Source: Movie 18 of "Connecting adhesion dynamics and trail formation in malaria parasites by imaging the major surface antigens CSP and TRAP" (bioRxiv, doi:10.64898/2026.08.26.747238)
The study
The authors film Plasmodium berghei sporozoites, the slender, curved stage taken from mosquito salivary glands, gliding on glass. They use orbital-ring TIRF microscopy, which excites mainly fluorophores close to the glass, to study surface proteins, the adhesin TRAP and the actin beneath the membrane.

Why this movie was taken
It belongs to the part on actin filaments when TRAP cleavage is inhibited. The parasite expresses an actin chromobody fused to GFP, a small antibody fragment that recognises actin filaments. It was treated with 100 µM TLCK, a serine-protease inhibitor used here to block rhomboid cleavage of TRAP; other movies show untreated parasites. Single panel, fluorescence only, shown with inverted contrast (darker means more GFP signal). The printed clock, apparently min:s, runs from 00:03 to 01:01; the methods give one frame per second for this line, but the file has more frames than that implies, so the exact interval is unsure. Scale bar 5 µm. No label marks the front or rear.

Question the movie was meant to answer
Where in the treated sporozoite is the actin chromobody signal, what shape does it have, and does it change over time?

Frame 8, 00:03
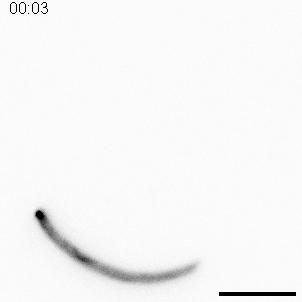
The sporozoite moves by gliding, without cilia or protrusions. In the established model, short actin filaments form in the narrow space between the plasma membrane and the inner membrane complex, where anchored myosin A drives them rearward. The filaments are coupled to the cytoplasmic tail of TRAP, whose outer part grips the substrate, so pulling TRAP backward pushes the cell forward. Rhomboid cleavage then releases TRAP, letting the adhesion go. TLCK is used here to block that release, so the question is what happens to actin when adhesins stay attached; as a broad serine-protease inhibitor, it may have other effects too.

The parasite, a smooth crescent roughly 12 µm along its arc, is already gliding as the film opens: from 00:00 to 00:03 it covers nearly 8 µm along its own curve, about 2 µm/s, with its weakly labelled end leading. The chromobody is very unevenly distributed: a compact cap at the trailing pole, and a weaker, elongated patch about 4 µm along the body from that pole, both carried with the cell. The cap is probably filamentous actin gathered where the motor would deliver it. The diffuse signal elsewhere probably includes unbound chromobody, and its fading toward the leading tip could reflect lift-off from the glass as well as less actin.

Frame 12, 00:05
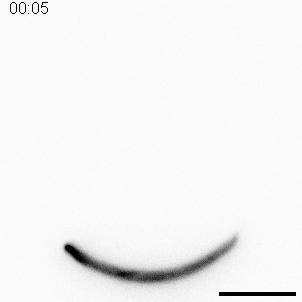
The sporozoite keeps gliding along its own curve with the weakly labelled end leading. Both tips advance about 3 µm in roughly 2 s by the clock, near 1.5 µm/s, a speed typical of untreated sporozoites in other work. TLCK has therefore not stalled the motor here: either enough adhesins are still released, or the parasite can pull free of uncleaved ones. The actin-chromobody cap stays at the trailing pole, consistent with myosin delivering filaments rearward.

The weaker patch stays about 4 µm ahead of the cap and travels with the cell. Filaments locked through TRAP to a fixed adhesion would stay still on the glass and slip toward the rear by about 3 µm, so this patch is probably not such a site; it may be a stable actin pool, or chromobody concentrated around or in the nucleus. The cap's apparent lengthening accompanies whole-cell brightness flicker, so it does not show new actin assembly.

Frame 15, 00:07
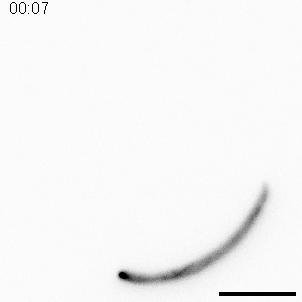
The TLCK-treated sporozoite speeds up without a stall and carries its actin-chromobody pattern with it. Both tips advance about 4 µm along the curved path in about 1.5 s, near 2.7 µm/s, and front and rear keep pace. If uncleaved adhesins were pinning the rear, that end should lag, stretch or snap forward; none of this shows, so adhesion turnover is still fast enough here, or remaining bonds break under load.

The cap is again a compact spot under 1 µm at the trailing tip, which confirms that its earlier lengthening was brightness flicker. Its persistence through two intervals of travel suggests a retained pool of actin filaments, probably held by rearward delivery balanced against disassembly, although stable anchoring would look the same. The weaker patch remains about 4 µm ahead of it, having moved almost the full distance with the cell; this further weakens the fixed-adhesion reading but does not separate an actin pool from nuclear-region chromobody.

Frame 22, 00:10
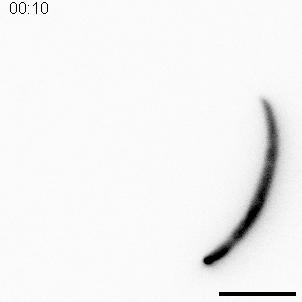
The TLCK-treated sporozoite slows briefly and recovers without losing its shape. Both ends advance about 5.5 µm in 3.5 s, averaging 1.6 µm/s, but speed falls from about 2.6 µm/s to below 1 µm/s around 00:08–00:09, then returns to about 2 µm/s by 00:10. Front and rear slow together and body length is unchanged, so this is more like a shared change in traction or drag than a tether at the rear. The trailing tip now sits where mid-body lay at 00:07, so the parasite slides along its own track without skidding sideways. This suggests that adhesion spreads enough along the body to guide it. It turns counterclockwise in this view, the usual bias of sporozoites, attributed in other work to their curved, asymmetric cytoskeleton.

The actin-chromobody cap stays at the trailing pole, and the elongated patch has travelled with the body, still about 4 µm ahead of it. That fixed spacing favours a structure held in the cell, such as a nuclear-region pool, over filaments clamped to the glass. The apparent extension of both signals at 00:10 is not evidence of assembly: the entire cell brightens abruptly between neighbouring frames, too uniformly for local polymerisation.

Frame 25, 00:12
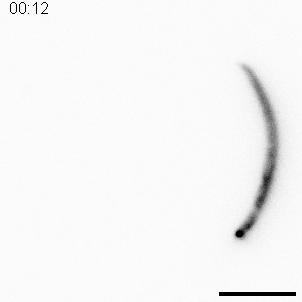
The TLCK-treated sporozoite glides on, sliding along its own track. Both ends advance about 2.7 µm in 1.5 s, a steady 1.8 µm/s or so. The trailing tip follows the arc the body had occupied at 00:10, and end-to-end length is unchanged, so there is still no sign of uncleaved adhesins tethering the rear.

With the whole-cell signal lower again, the actin chromobody resolves into a compact terminal cap, a short dim shoulder just ahead of it, and an uneven patch about 2.5–4 µm forward. Two denser parts within the patch keep nearly constant spacing from the cap in the dimmer frames, so it moves as a unit. This mottling fits clustered filaments or chromobody around the nucleus. The cap probably reflects filaments held at the rear, but display saturation prevents judging whether it gained or lost actin.

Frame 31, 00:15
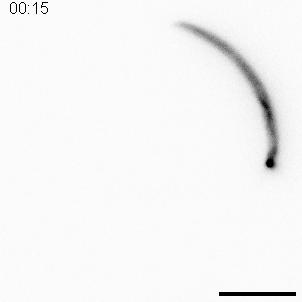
The TLCK-treated sporozoite keeps gliding without interruption: both ends advance about 5 µm in roughly 3 s, near 1.7 µm/s, much as before 00:12. Tip-to-tip length stays near 11 µm, again arguing that residual adhesions are not tethering the rear.

The last micrometre of the body now bends more sharply inward, carrying the actin-chromobody cap to the concave side. The cap does not lag, so this is probably slight flexing or tilting of a loosely held rear rather than capture by uncleaved TRAP.

The forward patch travels with the cell, its front still about 4 µm ahead of the cap, but its two dense parts give way to one stronger forward focus with a fading tail. Overall brightness is fairly steady, so flicker does not explain this. Filaments may be redistributing, or body roll may be bringing different parts near the glass. The patch is therefore less fixed internally than my 00:12 note implied.

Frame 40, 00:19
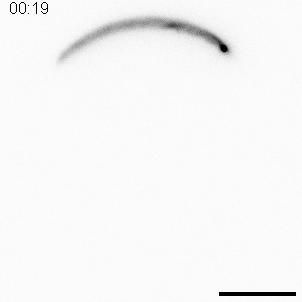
The TLCK-treated sporozoite keeps gliding without a pause, both ends advancing about 8 µm in roughly 4 s, or 2 µm/s. The trailing tip now sits on the arc the forward body occupied at 00:15, and tip-to-tip length is still near 11 µm. The inward bend at the rear straightened soon after 00:15 without the tip lagging or snapping forward. That supports brief flexing or tilting of a loosely held rear over a lasting bond through uncleaved TRAP.

The actin-chromobody cap stays compact at the trailing tip, so the rear pool outlasts the bend and several more micrometres of gliding. The forward patch keeps its place, roughly 4 µm ahead, but looks smaller and weaker. The mid-body has paled by the same fraction, nearly 30%, so the patch is still about 1.4 times as strong as its surroundings. Reduced contact with the glass, or bleaching, therefore explains the fading better than a specific thinning of its filaments. Its identity remains open.

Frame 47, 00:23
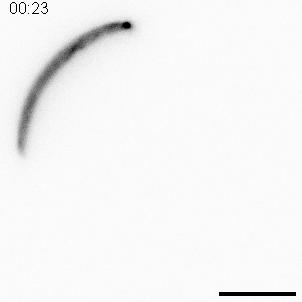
The TLCK-treated sporozoite keeps gliding at close to 1.9 µm/s, both ends advancing about 6.5 µm in 3.5 s. The trailing tip again sits on the arc occupied by mid-body at 00:19, and end-to-end span is unchanged, so adhesion still guides the cell without a detectable tether.

The actin-chromobody cap remains compact at the trailing tip. The forward patch keeps its 3.7 µm spacing and is again a distinct short streak, even in the dimmer moments just before 00:23. Its contrast against the mid-body is little changed since 00:19, as expected if a retained structure is seen through changing contact and brightness.

Whole-cell flicker raises all the signal, but the front-to-rear balance has changed too: the leading half, paler than the rear at 00:19, now matches the stretch between patch and cap. The front has probably settled closer to the glass, or the body has rolled; forward movement of chromobody is possible but not shown.

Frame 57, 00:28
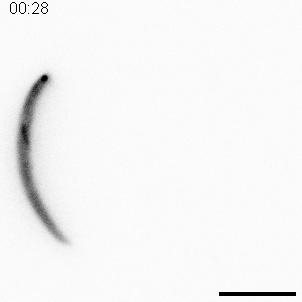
The TLCK-treated sporozoite slows and recovers without stopping. Both ends advance about 6.5 µm in 5 s, averaging 1.3 µm/s, but unevenly: about 1 µm/s around 00:23–00:25, rising gradually to nearly 2 µm/s by 00:28. Front and rear change together and the end-to-end span is unchanged, which suggests a reversible change in drag or traction along the body rather than rear tethers that catch and break.

The actin-chromobody cap still rides compactly at the trailing tip, but it has become smaller: at matched brightness its dark area is about a third less than at 00:22, while the mid-body has not dimmed. The rear pool may be losing filaments or bleaching locally, or the tip may sit a little higher. The patch remains 3.6 µm ahead and now appears as a streak about 1 µm long, slanting across the body from its convex edge. That off-axis position hints at a local filament bundle or chromobody beside the nucleus more than a uniformly filled nucleus, although TIRF shows only the side near the glass. The rear again outweighs the front, so the forward shift at 00:23 was reversible, as tilting or rolling would produce.

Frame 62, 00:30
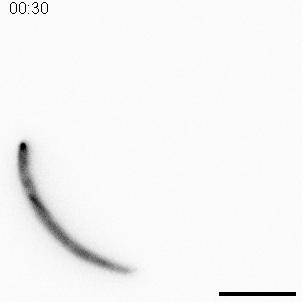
The TLCK-treated sporozoite keeps most of the speed it regained by 00:28 while keeping its actin pattern. Both ends advance roughly 4.7 µm in 2.5 s, near 1.9 µm/s. Movement dips for about half a second just after 00:28, to about 1 µm/s, then picks up at both ends together. With end-to-end span still near 11 µm and no rear snap, the dip was probably a temporary rise in drag or drop in traction across the body rather than an uncleaved TRAP bond breaking at the rear. The trailing tip now lies on the arc occupied by the body near the patch at 00:28.

The actin-chromobody cap stays compact. The patch remains about 3.8 µm ahead but no longer slants across the body: it runs along it, fading forward from a sharper rear end. The stretch ahead of the patch again about matches the one behind it. Rolling or tilting of an internally held structure could explain both changes, although local filament rearrangement remains possible.

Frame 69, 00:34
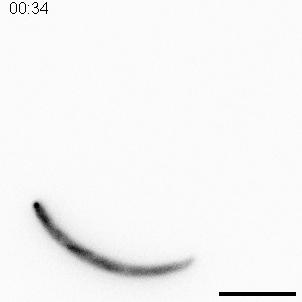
The TLCK-treated sporozoite slows again but does not stall. Both ends advance only about 4 µm in roughly 4 s. Steps shrink from near 2 µm/s just after 00:30 to about 1 µm/s by 00:34, so the recovery at 00:30 was brief. Front and rear slow together, and the end-to-end span stays near 11 µm. This again suggests higher drag or weaker traction along the body, perhaps from adhesins turning over slowly, rather than a single tether at the rear.

The actin-chromobody cap remains compact and now sits where the patch lay at 00:30, while the patch has moved on with the cell, still about 3.8 µm ahead. Its oblique course from the convex edge is visible again, as expected for a retained structure viewed at changing tilt. A shoulder extending 1–1.5 µm ahead of the cap now approaches the patch in intensity. It also shows, more weakly, in dimmer moments, so filaments may be gathering there as the cell slows, but whole-cell brightening and closer rear contact could explain much of it.

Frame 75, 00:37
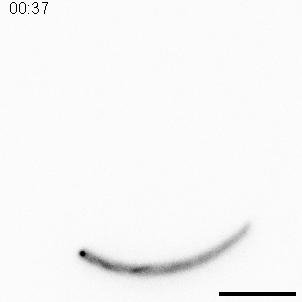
The TLCK-treated sporozoite picks up again: both ends advance about 4.3 µm in roughly 3 s, near 1.4 µm/s against about 1 µm/s at 00:34. The steps are fairly even and shared by front and rear, and the end-to-end span is still near 11 µm, so the slowdown ended without a snap. This fits a reversible change in traction or drag, not rupture of one persistent TRAP bond.

The actin-chromobody cap stays compact, with the patch still about 3.7 µm ahead. The shoulder between them has become a weak, separate streak along the convex edge, about 1.7 µm ahead of the cap, with paler cytoplasm behind it. Its densest part has travelled with the cell and, if anything, shifted slightly forward relative to the cap, opposite to filaments being swept rearward or clamped to the glass. It persists as the cell dims and speeds up, weakening my 00:34 link to slowing. It may be a small filament cluster, or peripheral signal exposed by roll.

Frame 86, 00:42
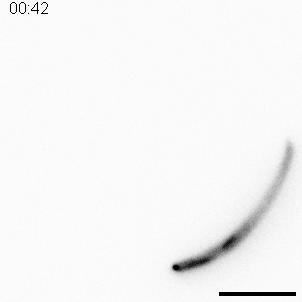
The TLCK-treated sporozoite speeds up, slows and partly recovers while keeping its actin pattern. Both ends advance about 6 µm in 5.5 s, but movement peaks near 2 µm/s around 00:38, falls to about 0.6 µm/s around 00:41, then returns to about 1 µm/s. As it slows, the leading half fades almost to background while the extreme tip and the rear stay visible. That is too local for whole-cell flicker and suggests the body arched away from the glass behind an attached tip. The arch persists: the leading half is still nearly invisible at the start of 00:42, and its return half a second later coincides with a momentary brightening of the whole cell that probably lights deeper above the glass. Fewer contacts would give the motor less traction, which may explain this slowdown better than slow adhesin turnover, although one coincidence does not prove cause. The rear never lags.

The actin-chromobody cap and the patch, 3.8 µm ahead, persist. The convex-edge streak has travelled with them and now reads as a strong band extending back nearly to the cap. It was weaker just before, so the brightening contributes most of this, although filaments may also have gathered there.

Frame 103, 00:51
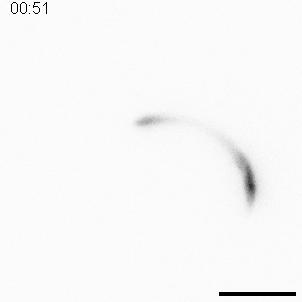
The TLCK-treated sporozoite becomes held at its rear, lifts most of its body off the glass, and then breaks free. From 00:42 to 00:45 the front advances about 3.3 µm but the rear only 1.8 µm, while the front half swings inward off its track. The rear keeps slowing as the contact zone shrinks backward: the middle fades, the leading tip loses and regains the glass, and at 00:49 only about the last micrometre is visible, creeping at 0.1–0.3 µm/s. The lifted body still shows as a blurred arc in momentary brightenings at 00:47 and 00:48, so the cell is whole. This is what a rear adhesion released too slowly would produce; sporozoites with TRAP cleavage-site mutations also stick at the posterior end and later disengage (PMC3406075). A link to TLCK is nevertheless unproven in one cell.

The actin-chromobody cap is the last part in contact, sharp throughout the hold, so the rear actin pool sits at or beside the gripping site. At 00:50 the leading tip touches down again; within about a second the cap dims and disappears, the visible rear moves forward about 2 µm, and the cell lies in a tighter curve, about 9.5 µm end to end. Renewed front traction may have pulled the rear free. The cap has probably lifted out of the TIRF field, since no labelled remnant stays at the hold site. The streak that lay about 2 µm ahead of it is probably now the dominant signal.

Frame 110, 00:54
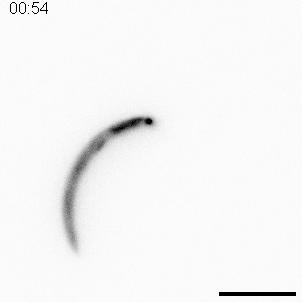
The TLCK-treated sporozoite settles its middle back onto the glass and accelerates before its rear tip returns to view. Its front travels about 10 µm in roughly 3 s, starting near 2 µm/s and then exceeding 3 µm/s, its fastest run so far. The rear that had held the cell almost still until 00:50 is now off the glass and follows freely, so the run probably reflects restored front traction with little adhesive drag behind: the hold was strong but temporary. The parasite stays tightly curved, with an end-to-end span near 10 µm.

The actin-chromobody cap reappears at the trailing tip within about half a second, where a pale tail had just been. That return favours lift-off and re-contact over dispersal and rebuilding. Ahead of it lies a strong streak about 2 µm long, while a weak spot on the concave edge, 3.6 µm from the cap, is probably the original patch. Having earlier slanted from the convex edge, it suggests body roll. The rear therefore holds at least three retained pools, whose relative intensities track contact and orientation as much as filament content.

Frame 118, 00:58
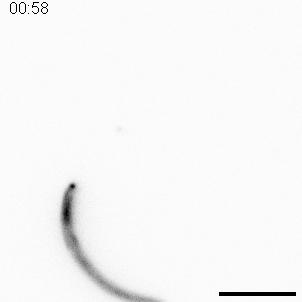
The TLCK-treated sporozoite slows sharply, speeds up again and leaves labelled material behind. Both ends move at only about 1 µm/s just after 00:54, so the fast run was brief, then pick up together to just over 2 µm/s from about 00:57. The front then leaves the field.

As the rear pulls away, a faint spot of actin chromobody stays fixed on the glass where the trailing tip had been around 00:56. This is the first visible remnant. Because the chromobody is intracellular, the spot is probably a small membrane-bound fragment pinched from the rear, perhaps where uncleaved TRAP held on. Its release coincides with the speed-up, but the front had slowed equally, without stretching, so a breaking rear tether is unproven, as is any role of TLCK.

The cap remains, looking smaller as the whole cell dims, so its loss of material cannot be judged. The streak and weak concave-edge spot, about 3.6 µm from the cap, travel with the cell, again as retained pools.

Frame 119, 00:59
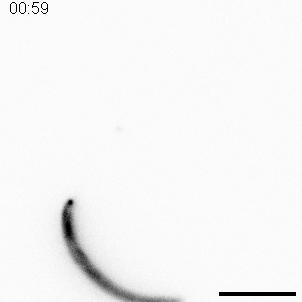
The TLCK-treated sporozoite keeps gliding with its rear actin pools carried along intact. The actin-chromobody cap and the streak ahead of it each advance about 1 µm in half a second, so the run at about 2 µm/s continues. The front, now skirting the field edge, moves on by a similar amount, so there is no sign of the rear being held back. The cap sits slightly inside the body's previous track, as during the brief rear flexing at 00:15.

The remnant stays fixed on the glass, now about 5.7 µm behind the cap with no visible strand between them, which supports a fully detached fragment. It does not brighten with the cell. Light reaching deeper for a moment would do this, raising the thick cell body but not a thin fragment lying on the glass. The cap stays compact, and the concave-edge spot, about 3.5 µm ahead, blends into a brighter mid-body for the same reason, not through filament assembly.

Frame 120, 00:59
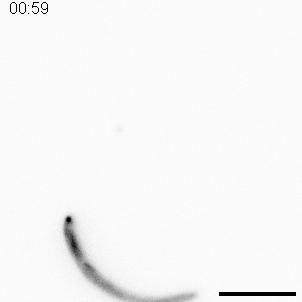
The TLCK-treated sporozoite glides on with front and rear in step. The cap and the leading tip, now visible again along the field edge, each advance about 1 µm in half a second, so the cell still moves at about 2 µm/s. The end-to-end span stays near 9.7 µm and the rear tip falls back onto the body's former track, so the slight inward bend was again brief flexing rather than capture by uncleaved TRAP.

As the momentary brightening ends, the rear actin-chromobody pools separate clearly: a compact cap, a paler gap, the streak about 1.7 µm ahead, and the former patch as a sharp-ended line slanting from the concave edge, roughly 3.3 µm from the cap. Their nearly constant spacing supports retained structures, and makes the previous blending of patch and mid-body a brightness effect, not assembly. The cap stays dark while the streak pales, but saturation prevents reading this as actin transfer.

The remnant stays fixed, now nearly 7 µm behind the cap, with no visible strand.

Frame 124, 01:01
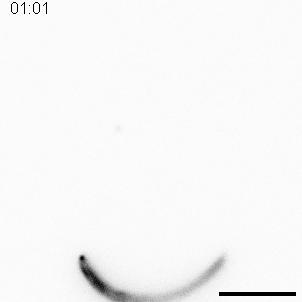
The TLCK-treated sporozoite brakes sharply. Its front advances about 3 µm and its rear about 2.6 µm in 2 s, but nearly all of this comes before 01:00; both ends then slow together from about 2 µm/s to roughly 0.3–1 µm/s. As they slow, the stretch behind the leading tip fades while the tip itself stays visible, so the front half is probably arching off the glass as it did at 00:41, leaving the motor fewer contacts. The end-to-end span shortens slightly, to about 9.3 µm, which may reflect this bending; it does not by itself show uncleaved TRAP holding the rear.

The actin-chromobody cap stays on the body's former track but looks smaller, while the streak about 1.8 µm ahead darkens and the leading half pales. These opposite changes exclude uniform flicker alone; tilting that presses the streak to the glass is likely, although filament redistribution remains possible. The former patch is now only a weak thickening about 3.6 µm from the cap.

The faint remnant stays fixed, nearly 9 µm behind. Up to this point, actin-chromobody signal is mostly rear-biased, with a recurrent terminal cap and variable forward streaks that travel with the cell. This one cell cannot show which features TLCK causes.

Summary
The sporozoite glides because myosin A, in the established model, pushes short actin filaments rearward beneath the plasma membrane; TRAP couples them to the glass, and rhomboid cleavage later frees the adhesion. TLCK is meant to block that last step. This parasite glides from 00:00 to about 00:42, mostly at 1–2 µm/s, turning counterclockwise with its weakly labelled end leading. Brief slowdowns (00:09, 00:24, 00:33, 00:41) are shared by front and rear, so until then adhesins turn over fast enough or bonds yield under load.

The actin-chromobody cap rides at the trailing pole, with a patch 3.3–4 µm ahead. From 00:42 the rear lags and the body lifts; at 00:49–00:50 the parasite is held almost still by its rear, with little but the cap touching the glass. The front then touches down, the rear releases by 00:51, and a run exceeding 3 µm/s follows; the cap is back by 00:54. A faint labelled spot stays on the glass where the rear tip lay at about 00:56. From 01:00 the cell brakes and lifts again: the cap fades at 01:02, and from 01:04 to the end at 01:06 only one compact, nearly stationary spot touches the glass, probably the cap set down about 2 µm further on.

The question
Actin chromobody is concentrated toward the rear: a compact terminal cap, under 1 µm when whole-cell brightness is low, plus one or two elongated patches or streaks within the rear 4 µm (00:03, 00:15, 00:30, 00:54, 01:01). It does change. The cap shrinks to about half its area between about 00:20 and 00:35 while the mid-body keeps its signal, then stays about that size whenever it touches the glass; filament loss, local bleaching and slight lift are not separated. It vanishes only around 00:51–00:54 and 01:02–01:03, when lift-off probably hides it. The forward patch holds its position while its shape varies; the streak nearer the cap, weak at 00:37, dominates by 00:54. Momentary whole-cell brightenings, saturation and changing glass contact prevent equating most intensity changes with assembly or loss. In two other, apparently untreated sporozoites of the study (Movies 16 and 17), the signal is also rear-biased but forms elongated strands over roughly the last 3 µm rather than a round terminal cap. That is suggestive, but too few cells to show TLCK's effect.

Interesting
1. The rear holds the cell at 00:49–00:50, and probably at 01:04–01:06, with the actin cap at the gripping site. Sporozoites with TRAP cleavage-site mutations also stick at the posterior end (PMC3406075), so slow TRAP release is a good candidate. I am sure of the hold, not of the cause: Movie 16 also ends with only its rear in contact. Imaging TRAP and actin together, with hold times counted with and without TLCK, would test this.

2. The fixed spot left at about 00:56 may be a membrane-bound fragment pinched from the rear, carrying cytoplasm or actin. I am fairly sure it is detached, but unsure of its content; the longer hold at 00:49 left no such spot. Co-imaging a membrane dye, TRAP and free cytosolic GFP would help.

3. The cap and forward patch keep their spacing over many body lengths, suggesting anchored actin pools or, for the patch, actin in or around the nucleus, where filament bundles have been seen in sporozoites (PMC12019134). I am confident of the co-movement, not of the identity. A nuclear stain, a cytosolic control, photobleaching and an actin-disrupting drug could separate these.

